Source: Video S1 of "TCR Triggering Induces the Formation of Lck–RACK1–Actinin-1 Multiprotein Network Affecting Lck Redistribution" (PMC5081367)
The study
The authors ask how the kinase Lck is moved within T cells when the T-cell receptor is engaged, and whether the scaffold protein RACK1 has a part in this. They use microscopy and biochemistry on mouse CD4+ T cells and on human cell lines.

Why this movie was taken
To follow RACK1 over time in living T cells mixed with antigen-presenting cells. Wild-type Jurkat T cells express RACK1 fused to EGFP (green, shows where RACK1 is). They were mixed with RAJI B cells loaded with the superantigen SEE, which lets the two cell types form conjugates; the contact site is called the immunological synapse. Only green is evident in the two frames checked, so the B cell may not be visible. Live fluorescence microscopy at 37°C, single panel. The methods give one image every 15 s for this kind of imaging; the last frame is labelled 15 min, while the first has no label. No scale bar is seen in these frames.

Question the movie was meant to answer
Where is RACK1 in the T cell, and does its distribution change over time in the presence of the B cell?

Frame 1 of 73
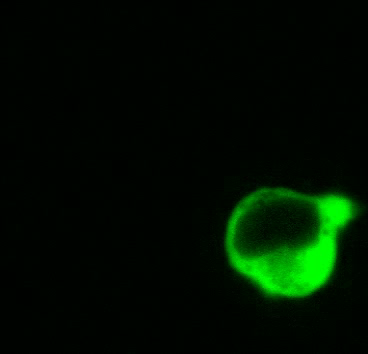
This Jurkat T cell is the reporting half of a two-cell system. A RAJI B cell loaded with SEE can engage it, because the superantigen bridges MHC class II to the T-cell receptor's Vβ chain. In T cells generally, receptor engagement lets Lck phosphorylate the receptor's ITAMs, recruiting ZAP-70, while actin and the microtubule-organising centre reorient toward the contact and build the synapse. RACK1 is a WD-repeat scaffold that binds kinases and also sits on the 40S ribosomal subunit, so a large cytoplasmic pool is expected. The experiment asks whether that pool redistributes when a B cell is present, as a scaffold helping to move Lck might.

At the start, RACK1-EGFP is cytoplasmic and largely excluded from the nucleus, the big dark compartment pressed to one side. The nucleus leaves only a thin cytoplasmic rim around much of itself and a deep pool on the opposite side, where RACK1 is already uneven, densest along one flank. The cell also extends a rounded, RACK1-filled protrusion beside the nucleus, possibly a pseudopod or bleb. The B cell is unlabelled, so neither bright region can yet be called a synapse; thicker cytoplasm and signal saturation could also exaggerate them.

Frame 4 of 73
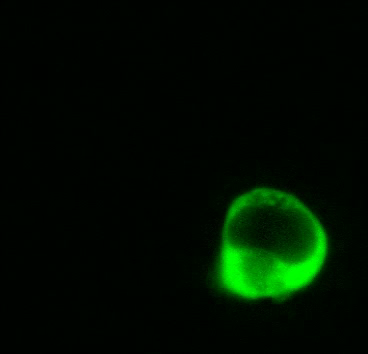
The T cell is reshaping its cortex quickly, and its RACK1-rich cytoplasm moves with it. The rounded protrusion is gone within one frame interval, and the neighbouring flank becomes broad and RACK1-dense, as if the contents had drained back into the cell body. So brief a structure fits a bleb or exploratory pseudopod better than a stable synapse, although movement out of the focal plane could also hide it. Faint, small protrusions then appear on the opposite flank and lower edge, so the cell is still probing.

By the end, the first dense flank has thinned and a second RACK1-rich pool occupies the opposite flank, while the nucleus has tilted. Actomyosin-driven cytoplasmic flow or cell rotation probably explains this in under a minute, without RACK1 being specifically recruited. The dimmer zone between the pools may hold the Golgi and centrosome, whose organelles would exclude ribosome-bound RACK1. No lasting polarity toward a B cell is established yet.

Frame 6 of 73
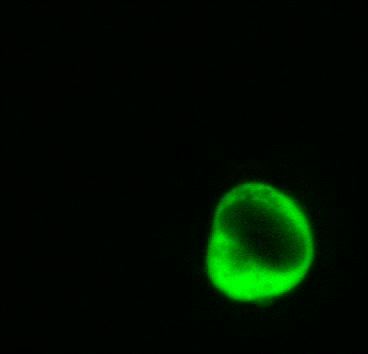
The T cell is turning its interior and drifting sideways, and its RACK1-rich cytoplasm is resettling as one mass. Over roughly half a minute the two pools join into a continuous band beneath the nucleus, on the same side as before, while the nucleus tilts further. The dim zone shrinks and shifts toward one flank but stays against the nucleus. Moving with the nucleus fits a centrosome–Golgi region coupled to it, though a tilt through the focal plane could give the same view.

RACK1 also fills the thin rim on the far side of the nucleus, which narrows and then thickens within two frames, so local density is probably still following cytoplasmic thickness. A small RACK1-containing blob appears just outside one flank and is then gone, perhaps the tip of a protrusion seen in cross-section. The faint bump on the lower edge persists, so it is steadier than the other protrusions, but with RACK1 no denser there it gives no evidence of a synapse.

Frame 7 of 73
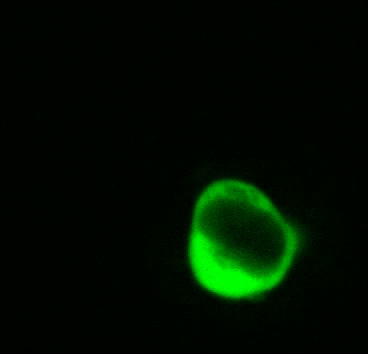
The T cell is moving sideways by roughly a sixth of its own width in one interval, and its RACK1-rich cytoplasm is gathering into a single crescent. This crescent now spans the leading flank and lower side, while the band thins toward the trailing flank and the far rim dims. The nucleus stays on the opposite side of the crescent and appears to fill more of the trailing half. Actomyosin contraction probably pushes cytoplasm forward as the cell crawls, although passive drift with a tilt could look similar.

The trailing flank is drawn into a blunt corner with a faint haze beyond it, perhaps a retracting tail or an out-of-focus protrusion. The lower bump is fainter and lags behind the cell body, as a weak attachment might.

The dim zone has largely filled with RACK1, which weakens my centrosome–Golgi reading unless that region left the focal plane. Saturation hides any finer enrichment within the crescent, and without a visible B cell this polarity cannot be called a synapse.

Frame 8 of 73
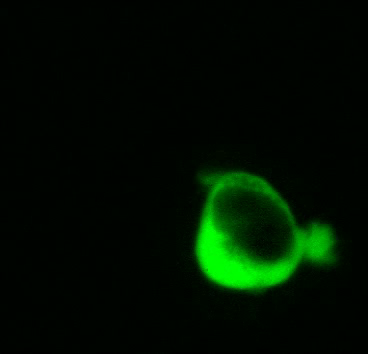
The T cell is pushing out a large RACK1-filled protrusion from the flank I had called trailing, reaching about a third of a cell width within one interval. It grows from the blunt corner and haze seen before, so those were more likely its beginning than a retracting tail. The cell body also shifts toward this side, reversing its earlier drift, so "leading" and "trailing" no longer hold.

Pressure-driven blebbing could act this fast, but the broad, angular end beyond a narrower neck fits an actin-based pseudopod better. It could be spreading against an unseen B cell, though nothing here shows one. A smaller, fainter protrusion emerges beside the far rim, so the cortex is active at more than one site.

RACK1 in the large protrusion is about as dense as in the nearby rim. The main crescent stays mostly on the opposite side, extending somewhat further beneath the nucleus. That suggests cytoplasm filling new space, without evident RACK1 recruitment so far.

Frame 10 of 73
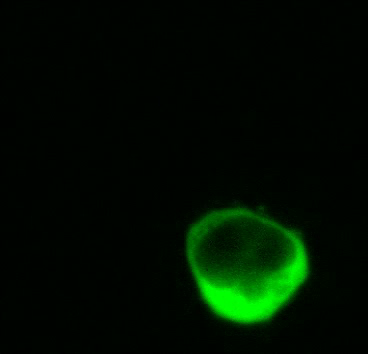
The T cell has withdrawn its large protrusion and shifted toward its RACK1-rich side. Within one interval only a short stub and faint wisps remain, so if that pseudopod touched a B cell, the contact did not hold in this plane. This weakens my suggestion that it was spreading on one. The small protrusion beside the far rim also goes.

The body then moves by nearly a quarter of its length in one interval, after a slower start, with the RACK1 crescent in front and the nucleus behind. Crawling T cells usually carry the nucleus ahead of the centrosome, so pulling by an unseen partner or passive drift is as plausible as crawling.

RACK1 thins along one flank and builds up on the flank that lost the protrusion, while the nucleus's long axis turns. Rotation and returning cytoplasm probably explain this without recruitment. A dim notch reopens between the two arms, reviving the centrosome–Golgi reading, though nuclear indentation fits too.

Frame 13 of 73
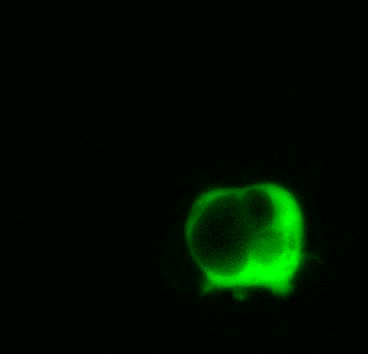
The T cell is building a flat face with flared edges, the first shape here that looks like spreading against a partner. After rounding up, it squares off its lower side from one corner. Within the next interval that side becomes slightly concave between two RACK1-containing flanges, with a small bump between them. A rounded, unlabelled B cell could fit there, with actin pushing the flanges around it. The body also shifts away from that side by about a fifth of its length, so partial retraction with lagging attachments remains possible.

RACK1's dense pool lies behind part of this face but also climbs the adjoining flank as the nucleus swings aside, so cytoplasmic rearrangement is still the simpler reading than selective recruitment to the synapse.

The nucleus now appears deeply indented or lobed. A rounded zone of intermediate RACK1 sits in the indentation, supporting a centrosome–Golgi region, although a change in focal plane could reveal the same shape. The face must persist to count as a synapse.

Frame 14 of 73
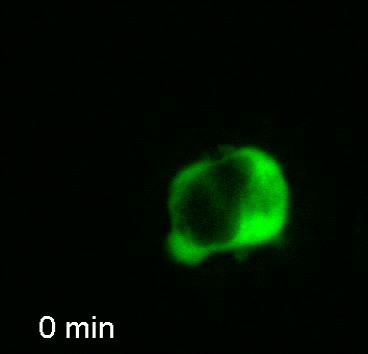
The T cell is leaving the side where it had built the flat face, moving away from it by about a third of its width in one interval. One flange has nearly gone, while the other has swelled into a rounded, RACK1-filled lobe and the small bump between them has faded. That weakens my spreading reading: the face was more likely a partly attached, retracting edge. Faint ragged protrusions now appear on the opposite, advancing side, perhaps probing in that direction.

The clock starts here at 0 min, so the authors probably place first contact near this frame and the earlier frames serve as a baseline. No second cell is seen touching this one. A very faint granular patch does enter the edge of the field, beyond the RACK1-rich flank and about half a cell width away; it could be an unlabelled neighbour, possibly the B cell, but nothing identifies it.

RACK1 is still densest beside the nucleus, toward the rear of this movement, and is not concentrated at the new protrusions. The band under the nucleus thins as the lobe fills, as redistributed cytoplasm would. The intermediate zone broadens and the nuclear indentation blurs, so a focal shift may contribute.

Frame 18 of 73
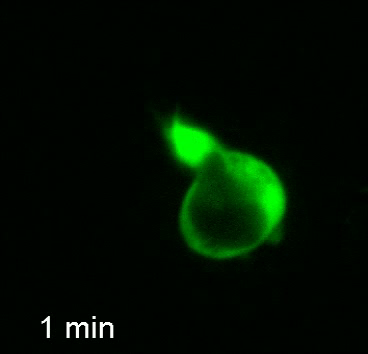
The T cell is moving RACK1-rich cytoplasm into a new protrusion as dense as the main pool. The rounded lobe narrows to a stub and is gone within two intervals, as the cell rounds up. On the side where ragged protrusions were probing, a hair-thin process appears, thickens with RACK1, and then in one interval becomes a broad body with spiky tips beyond a narrow neck. This sequence fits a filopodium-like probe that found a hold and then widened by actin growth and cytoplasmic flow, possibly on the unseen B cell.

The neighbouring arm of the RACK1 pool dims as the protrusion fills, while the far flank stays dense, suggesting transfer from nearby. The nucleus also tapers toward the neck, as if drawn by the same forces. This protrusion is far denser than most of the rim, so selective recruitment becomes possible. The protrusion present at the very start was just as dense, however, well before the clock began and with no sign of a partner, so high density alone does not point to a synapse. Bulk flow, thickness and saturation could explain it, and it must persist to count as one.

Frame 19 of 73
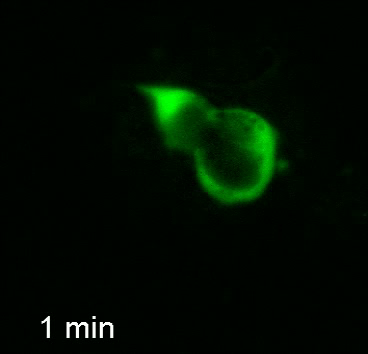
The T cell is hauling its body, and probably its nucleus, into the protrusion that filled in the previous interval. The body advances by about half its width in one interval, while the protrusion lengthens and the narrow neck opens into a broad waist. A RACK1-poor zone now runs through that waist into the protrusion, continuing the nuclear taper seen before. Actin-based anchoring at the front and myosin contraction behind could squeeze a lobe of nucleus through, though intermediate signal at its front means some cytoplasm overlaps it.

The whole cell's RACK1 signal drops by about 30% and its outline shrinks in this same interval, too abruptly for bleaching. Faint out-of-cell structures sharpen at the same moment, so the focal plane probably changed. The thinner rear flank and smaller body therefore cannot be read as RACK1 leaving them, and part of the neck's apparent opening may be a new optical slice.

Within this slice RACK1 forms a dense cap at the far end, behind a straight edge drawn out to a point, perhaps pressed against the unseen B cell. Persistence of this front favours a firm hold, but cytoplasm displaced ahead of the nucleus would also make such a cap. RACK1 also remains along the rear flank and rim, so redistribution is partial and selective synaptic recruitment is still unproven.

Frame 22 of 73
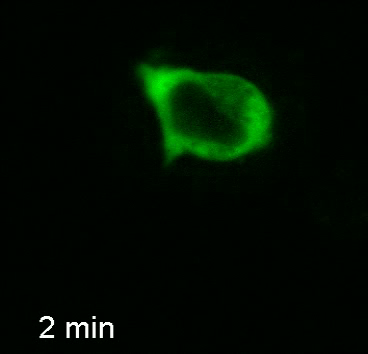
The T cell is finishing its transfer into the new front and now braces there with a broad, slightly concave face between two pointed corners. The upper corner barely moves while the rear body is drawn up to it, fastest in the first interval, and the waist then fills out. That fits an anchored front with myosin pulling the rear in. The nucleus-like dark zone passes continuously through the waist and ends up just behind the face, supporting a squeezed nucleus. An unseen B cell could fit against this face, which is more persistent than the earlier one.

RACK1 does not become more concentrated along it. The dense cap at one corner dims, a thin band appears along the face, and the opposite corner fills moderately, while the rear flank remains rich. This favours cytoplasm squeezed ahead of the nucleus and then spreading back over selective recruitment. The intermediate zone, if it is centrosome–Golgi, still lies on the far side of the nucleus, so a mature synapse is not yet evident.

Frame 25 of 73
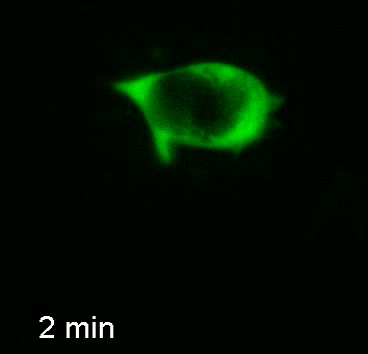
The T cell is holding its concave face and extending both corners into RACK1-filled flanges, as a cell would when its edges wrap around a rounded partner. The upper corner sharpens and reaches outward over successive frames. The lower one becomes a finger, but its tip barely moves while the face advances past it, so it may be an anchored, lagging attachment rather than new growth. The face's persistence strengthens the case for contact with the unseen B cell.

RACK1 fills the flanges but thins along the middle of the face, where the nucleus presses close to the membrane. It rebuilds most strongly in the rear flank, where small spikes also emerge. This pattern still fits cytoplasm displaced by the nucleus rather than recruitment across the contact.

The intermediate zone stays behind the nucleus and then largely darkens as the nucleus appears to broaden, perhaps through nuclear rotation or a focal shift. If it marks the centrosome–Golgi, reorientation toward the face is not yet visible.

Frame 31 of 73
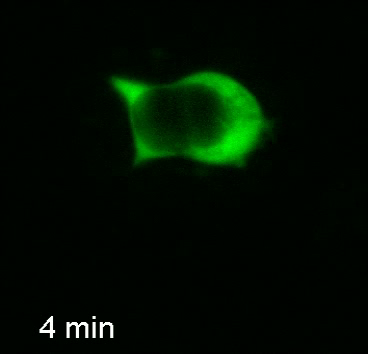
The T cell is consolidating its front: the concave face flattens and the nucleus settles against it, while the upper corner stays put. The lower finger broadens into a triangular flange as its base fills. Its tip then slides forward, mostly late in the interval, so it was not as fixed an attachment as I suggested. Continued adhesion with cortical tension between the corners fits, and the face has now lasted over two minutes. Its flattening suggests spreading on a broad surface or a tightening edge more than wrapping around a small partner; the B cell remains unseen.

RACK1 is reduced to a thin line along mid-face and above and below the nucleus, and stays in the corner flanges and a thickening rear crescent. If this face is the synapse, most RACK1 is on its far side, as displacement by the nucleus would produce.

The intermediate zone reappears as a rounded patch behind the nucleus, then largely fills with RACK1. If it is centrosome–Golgi, it has not reoriented toward the face, though focal shifts may affect its visibility.

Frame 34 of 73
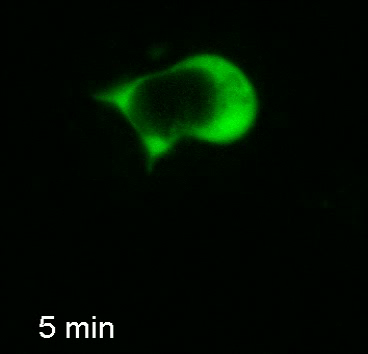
The T cell is swivelling with its front intact, as if attached to a partner and turning with it. The face rotates by roughly 20°, mostly after the first interval, while the distance between its corner tips hardly changes and the rear body swings the opposite way. A face that turns as a unit and has lasted about three minutes strengthens the case for a held contact with the unseen B cell, although neither corner is a fixed anchor, since both slide. Spikes at the rear briefly enlarge and then retract, leaving a smooth, rounded cap, as expected if protrusive activity is being confined to the front.

RACK1 becomes denser in the lower flange late on, as its base narrows behind a notch and its tip thins to a thread. Cytoplasm squeezed into a pinched corner would do this, but local enrichment at the contact edge is possible. Mid-face stays thin against the nucleus, and the largest pool remains at the rear, so overall redistribution toward the putative synapse is still not visible.

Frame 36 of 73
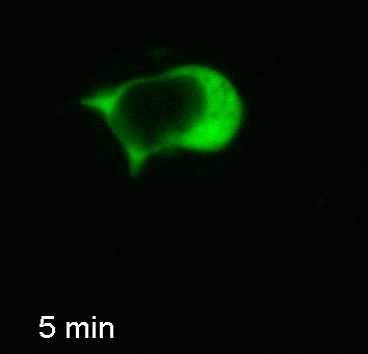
The T cell is advancing face-first as one unit, and its swivel has stopped. Both corners and the rear cap shift toward the face side by about a tenth of the cell's length while the face keeps its angle and corner-to-corner width. A faint speck nearby stays put, so this is not stage drift. Coordinated motion with the shape preserved fits a T cell pushing against, or being carried along with, an unseen B cell, but a crawling cell with a broad leading edge could do the same.

RACK1's dense spot in the lower flange does not last: within one interval it spreads into the lengthening tip, which then shortens and blunts. This favours pinched cytoplasm being released over the local enrichment I considered. The notch behind that flange also smooths, and a RACK1 bridge beneath the nucleus to the rear pool becomes clearer. The rear crescent still holds most RACK1, with small dim spots that may be organelles excluding it, and mid-face remains weak, so there is no net redistribution toward the putative synapse.

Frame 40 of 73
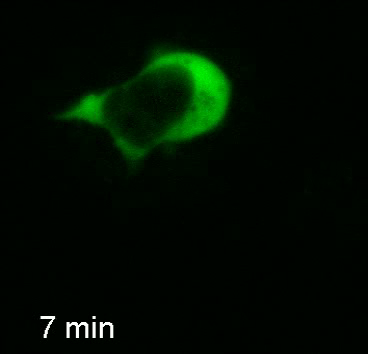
The T cell is shifting from a two-cornered front to one led mainly by its upper flange. Through the first two intervals it rotates gradually, its rear cap swinging away from the lower corner. Then the upper flange thrusts outward and, in the last interval, bends toward the face side, filling with RACK1 and narrowing to a point. Over that last interval the lower flange recedes, leaving a faint, blunt stub. Actin growth at one corner and weakening adhesion at the other could explain this, whether the upper flange is curling around the unseen B cell or searching beyond a loosening contact. The front no longer moves as one unit, and the lower flange may partly have left focus.

RACK1's denser region shifts from the lower to the upper part of the rear crescent, while the lower arm thins. A dim patch reopens behind the nucleus, supporting a centrosome–Golgi region still facing away from the front. RACK1 gain in the upper flange is local and new; cytoplasmic filling remains likelier than selective recruitment, since mid-face stays poor.

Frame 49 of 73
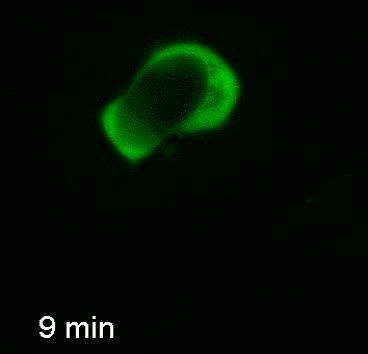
The T cell is rebuilding its face as a narrower, blunt front, and RACK1 again forms a continuous band along it, middle included, broader than the thin band that appeared at about 2 min. The upper flange retracts within about a minute while the lower corner fills with RACK1, so my one-flange front was only transient. The front then rounds into a lobe beyond a notched waist. Its dense lower cap quickly thins to a rim, and finally the front flattens between two close-set corners. Weakening corner adhesion with cortical contraction could round it, before it presses again on the unseen B cell.

As the band forms, mid-face RACK1 climbs within about a minute from roughly a third of the rear crescent's level to nearly equal it. The rear crescent thins and the darkest nuclear zone shifts back from the front, leaving a RACK1 gradient between them. Cytoplasm flowing into that space probably explains much of the gain, though recruitment at a contact is now more plausible than before. A focal shift could contribute to the haze. The dim, spotted organelle-like region stays behind the nucleus, so centrosome–Golgi reorientation is still not evident.

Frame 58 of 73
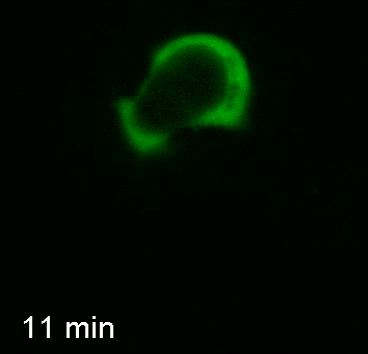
The T cell is pushing its nucleus back through the waist into the front lobe, sweeping RACK1 up against the far membrane. The flattened front first rounds into a distinct lobe, so the flat face in my last note was brief. The waist tightens and RACK1 fills the lobe fairly evenly. Over roughly the next minute and a half the dark zone advances through the constriction, leaving RACK1 as a crescent around its tip. Cortical contraction probably squeezes the nucleus forward, although a focal shift could contribute. The front ends straighter, with flared corners, as if spreading again on the unseen B cell.

RACK1's front band has now lasted about two minutes and is thicker at mid-face than on the earlier broad face. That keeps recruitment open, but clearing of the lobe as the nucleus enters favours displacement. The rear crescent remains rich, with the dim organelle-like patch still behind the nucleus, so redistribution is partial and centrosome–Golgi reorientation is still not evident.

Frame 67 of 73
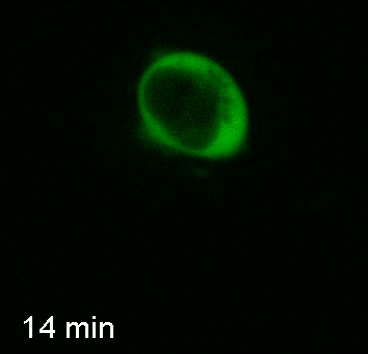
The T cell is giving up its front lobe and rounding up, with its nucleus back in the main body. The dark zone first pulls out of the waist and becomes round within about 45 s. RACK1 then fills the small lobe evenly, where before it formed only a crescent. This supports displacement: the earlier front band was largely cytoplasm pressed around the nuclear tip. Elastic recoil of the nucleus, with contraction at the neck, could explain the order.

The lobe then stays beside the body for about a minute, blurring, and later fades to a slight shoulder. It was probably drawn back, though it may partly have left focus. The flared corners I read as renewed spreading were therefore not a lasting hold.

RACK1 now encircles the nucleus but remains densest in the former rear crescent, with small dim organelle-like spots. I had assumed the B cell lay at the lobe; it could instead lie beside that crescent. The crescent's edge is drawn to a blunt point as the lobe fades, then smooths within about 45 s, so it gives no sign of a lasting contact.

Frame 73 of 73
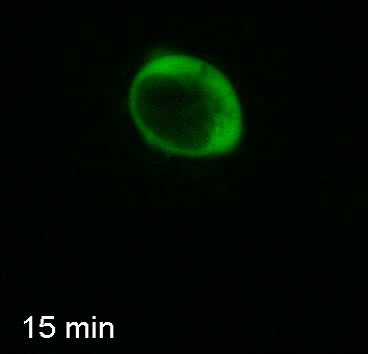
The T cell is completing its rounding and settling into a quiet shape. The shoulder left by the front lobe is absorbed over about a minute into a smooth, thin RACK1 rim, as cortical tension would produce. The nucleus settles toward that former front, while RACK1 thickens on the adjoining upper flank. Fluid cytoplasm displaced by the nucleus explains this pairing without recruitment. A small spike at the lower end of the crescent retracts within a few frames, and the body drifts only slightly.

RACK1 ends as a cytoplasmic ring, richest in the crescent opposite the former front and in the upper flank, with the dim organelle-like spots still there. Across the movie its distribution clearly changes, but mostly with nuclear position and cell shape. The crescent is polarised and could face the B cell. The very faint granular patch that may be a neighbouring cell does lie out on that side, but about half a cell width away and not touching, so the polarity cannot be tied to it. Showing synaptic recruitment would need a visible B cell and a free-EGFP or volume control.

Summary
The T cell couples a motile actomyosin cortex to a mobile nucleus, and RACK1-EGFP reports the cytoplasm between them. Before the clock starts (frames 1–13, about 3 min), the cell extends and withdraws protrusions while RACK1 forms shifting pools beside the nucleus. From 0 to 2 min (frames 14–22) it thrusts out a RACK1-dense protrusion and hauls its body and probably its nucleus into it, relocating by about three quarters of a cell diameter. It then stays near that place, wandering by about a third of a diameter and returning.

From about 2 to 6 min it holds a face between two flanges, with the nucleus against the face and most RACK1 in the rear crescent. By about 9 min a narrower front carries a broad RACK1 band, which becomes a crescent as the nucleus apparently squeezes into the front lobe by about 11 min. By about 12 min the nucleus has withdrawn, and by 15 min the cell is rounded. The concave face and reduced travel fit contact with a B cell, but no cell is seen touching it. A very faint granular patch, perhaps an unlabelled neighbour, lies on the opposite side from 0 min onward, separated from the T cell by a clear gap.

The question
Partly answered. RACK1 is cytoplasmic and largely excluded from the nucleus throughout (frames 1, 10, 22, 36, 73), and its distribution clearly changes. It enters the new front densely at frames 18–19. Along mid-face it then falls from about 0.7 of the rear crescent's level (frame 22) to about a third (frames 38–45), rises to nearly equal it at frame 49, and narrows to a crescent by frame 58. It ends as a ring richest opposite that front (frame 73).

The movie does not show whether the B cell causes this. Pools also shifted before 0 min, a protrusion just as RACK1-dense was present in frame 1, most changes follow nuclear position and cell shape, and the synapse cannot be located. Recruitment at frames 18–19 and 49–58 remains possible. In the paper's second movie, where B cells are labelled, a T cell spreads a similar concave face on a B cell and fills it with RACK1 within about a minute; RACK1 has left that contact by about 9–10 min while Lck remains. That makes a contact reading of the concave face here more plausible, and shows that RACK1 need not stay at one, but there too the RACK1 pool sits where the cytoplasm is. Saturation limits comparisons before frame 19. The 30% drop in signal between frames 18 and 19 is probably a focal change, and the slow dimming afterwards may be bleaching.

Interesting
1. The nucleus appears to pass through a narrow waist and back (frames 19–22 and 49–67), reshaping the RACK1 pool; between frames 49 and 58 the dark zone lengthens by about a fifth as it enters the lobe. Nuclear movement may drive apparent polarity. Moderately sure for the second passage, less so for the first, which coincides with the probable focal change. Test with a DNA dye, 3D imaging and free mCherry as a volume reference, with myosin II inhibition.

2. The cell travels far by frame 22, then remains near the same place to the end. This could be the stop signal that receptor engagement triggers in other T cells (PMC2928276). The slow phase is secure, because fixed marks are visible from about frame 19; before that there is no landmark, so part of the fast phase could be passive or stage movement. Cause uncertain in one cell. Test with calcium imaging, a labelled B cell and RAJI cells without SEE.

3. A dim patch with small dark spots recurs inside the RACK1 crescent, usually behind the nucleus. It may be centrosome–Golgi organelles that exclude RACK1. In other T cells the centrosome reaches the synapse within a few minutes (PMC7817182), so if this patch is the centrosome, its failure to turn toward the putative face argues against a mature synapse there. Low to moderate confidence, since nuclear indentation also fits. Test by co-imaging centrosome and Golgi markers with a labelled B cell.

